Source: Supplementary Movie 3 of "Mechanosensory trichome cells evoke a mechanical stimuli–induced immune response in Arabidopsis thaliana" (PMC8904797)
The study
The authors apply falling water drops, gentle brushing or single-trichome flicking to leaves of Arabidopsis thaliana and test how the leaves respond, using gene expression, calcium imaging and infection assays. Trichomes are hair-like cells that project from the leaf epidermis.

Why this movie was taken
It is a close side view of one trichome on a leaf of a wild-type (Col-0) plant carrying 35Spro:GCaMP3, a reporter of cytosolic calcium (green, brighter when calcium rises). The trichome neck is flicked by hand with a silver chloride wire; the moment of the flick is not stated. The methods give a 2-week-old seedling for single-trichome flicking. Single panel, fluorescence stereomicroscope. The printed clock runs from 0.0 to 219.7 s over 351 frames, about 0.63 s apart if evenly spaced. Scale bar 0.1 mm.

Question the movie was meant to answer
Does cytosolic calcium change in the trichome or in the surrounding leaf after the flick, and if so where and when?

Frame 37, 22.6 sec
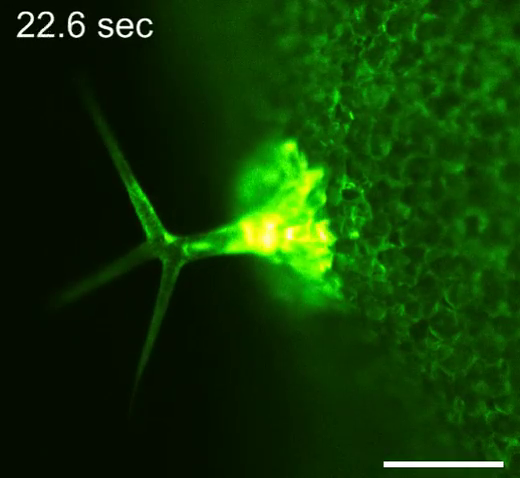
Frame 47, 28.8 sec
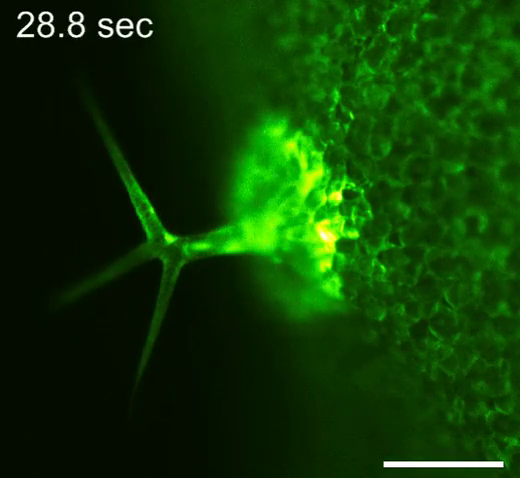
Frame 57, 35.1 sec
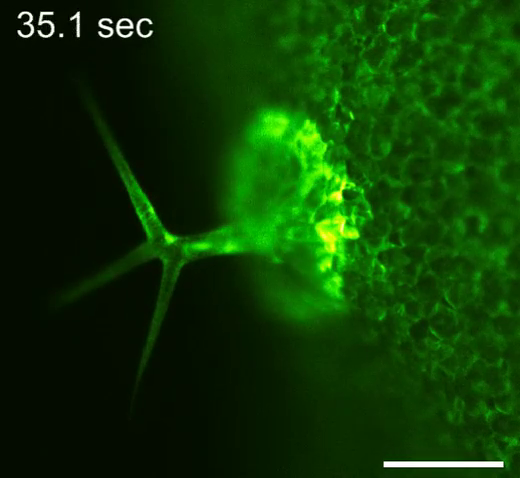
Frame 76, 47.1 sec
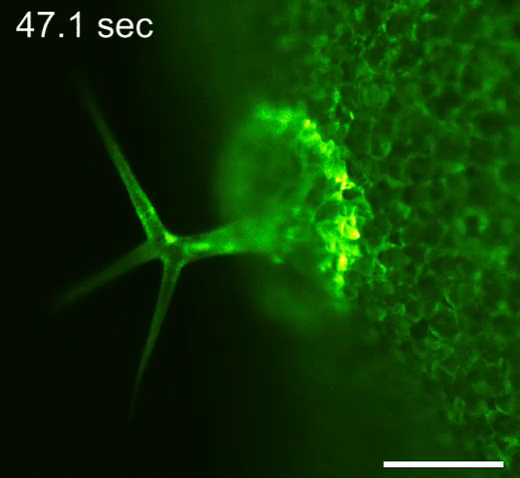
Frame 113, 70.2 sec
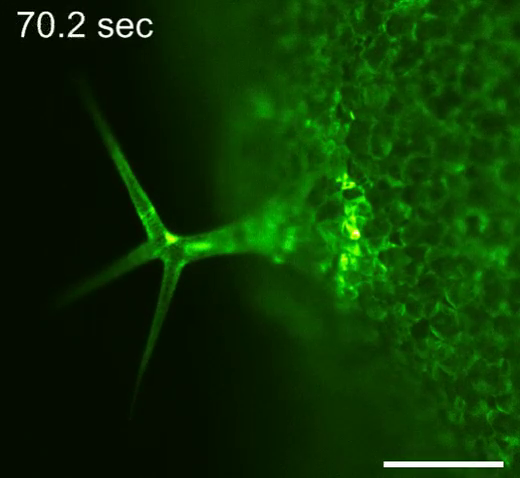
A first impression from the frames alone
Calcium transients seem to lengthen with distance from the trichome. Frames: the foot and inner skirt rise and mostly fall within about 15–30 s. A broad cell just inside the rim is bright at 25 s and much dimmer by about 47–50 s. A rim cell stays bright from about 35 s to beyond 125 s, and the outer star-shaped region stays near the display limit from about 180 s to the end. The upper rim is an exception, since it was recruited late yet faded by about 70 s. Inference: a diffusing agonist delivers a later, broader and weaker pulse with distance, so lengthening is a separate test from front slowing. A self-renewing relay would give similar-shaped transients in each cell. Differences in clearance between cells could also explain it.

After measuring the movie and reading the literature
Leaf calcium pulses lengthen away from the hair
In three of three flicked leaf hairs that could be measured, cells farther from the hair lit up with calcium later and stayed lit longer; the cause was not tested.

First, what was not tested. No messenger was imaged and no receptor mutant is shown, so the cause of the lengthening is untested. The outermost part of this movie cannot be used either: 303 of 315 outer patches are unfinished when recording stops.

What is seen is simple. After a leaf hair is flicked, calcium rises at its foot and a ring travels outward. In 3 of 3 trichomes that could be measured close up, cells farther out responded later and for longer. In this side view, median width runs from 9-10 s in the foot and inner skirt to 18 s inside the rim, 21 s in the upper rim and 53 s in the lower rim. The upper rim is not an exception: it fires earlier. In movie 2, with unfinished patches kept, the right trichome rises from 17 s at 70-100 um to 52 s at 190-220 um and 64 s at 250-280 um, rising in 8 of 8 sectors; the left rises from 26 to 84 s over 40-160 um. Drift, blur and saturation do not produce the trend.

Several results go against a stronger story. Measured against the raised level that cells settle to, width stops growing and falls beyond about 250 um on the right and 130 um on the left, so far lengthening is partly incomplete recovery. A plateau I first reported came mainly from leaving out unfinished patches, and I withdraw it. The two trichomes do not share one width-arrival curve. Movie 4 agrees in 15 of 19 trichomes but sits on a leaf-wide rise; movie 1 shows only a weak effect and none between centre and first ring.

Does lengthening prove a diffusing messenger? No. It argues against a relay of identical pulses at constant speed. On the right trichome width lags behind arrival time in 8 of 8 sectors, and simple diffusion fits poorly while adding a self-limiting cell response fits well. But that is one trichome, its parameters shift between fits, and the second trichome shows the lag only weakly. Pressure spread or a weakening relay remain open.

The source already plots the trend: in Fig. 4f four successive sites peak later, lower and broader, though the text gives only one speed. Bellandi and colleagues reported slowing touch-triggered waves and explained local waves by amino-acid diffusion; pressure diffusion is a published alternative. What remains new is only the measurement of width by distance. More top-view flicks, longer raw recordings and glutamate imaging would decide the mechanism.

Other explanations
1. Pure diffusion with a passive linear or Hill readout (first reader's favoured inference), 15%. For: order, weakening and broadening; the left trichome is roughly proportional. Against: on the right, width/arrival falls in 8 of 8 sectors and fits are poor. Extended release and complex uptake were not modelled.

2. Poroelastic pressure relaxation sensed mechanically, 15%. For: diffusion-like law, published alternative for local wound waves; the stimulus is mechanical. Against: nothing here separates it from a chemical messenger.

3. Relay, 13%. A relay with constant speed and identical pulses is contradicted by slowing, widening and weakening. A relay that weakens with distance is not excluded.

4. Cell type, tissue layer or slow recovery differing with distance, 10%. For: 35S reporter in all layers, mixed depths, and width against the after-level does not keep rising. Against: a smooth rise in 8 of 8 sectors well beyond the skirt.

5. Artefact, 2% for the near-trichome trend. Blur, drift and saturation were checked. Recording end and background rise do dominate the farthest zones.

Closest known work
Nearest opened for the observation: PMC8904797 (source), Fig. 4f, same experiment and same trend at sites 1-4 of one trichome. Left as new: only the numbers (widths by distance and sector, in 3 trichomes).

Nearest opened for the mechanism: PMC9586480 (Bellandi et al. 2022, read by passages). Same: touch at the trichome base gives a radial calcium wave that slows (n = 13); wound-triggered glutamate front r ~ t^0.494, D = 116 um2/s; local wound waves need GLR3.3. Different: the passages read track front and peak position, not pulse width at each distance; the right-trichome half-rise here follows roughly r ~ t^0.37.

PMC12054841 (2025, opened by passages): pressure diffusion as an alternative for the same local wound data.

Not opened, search abstracts only: PMC12187931, PMC10511701. Zhou et al. 2017 seen only as described in the peer review file.

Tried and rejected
Levelling-off of width beyond 210 um: withdrawn, it came mainly from dropping unfinished patches (a check against). One width-arrival curve for both trichomes: withdrawn (a check against). Blur, drift and saturation as the cause: rejected. Resting brightness or amplitude as the whole cause: rejected by partial correlations. Upper rim as an exception: rejected. Outermost main-movie zone as a long pulse: not measurable. Simple diffusion fits: poor on one trichome. Movies 1 and 4 as strong replicates: too coarse or confounded. A check failed on syntax and was rerun as a check.

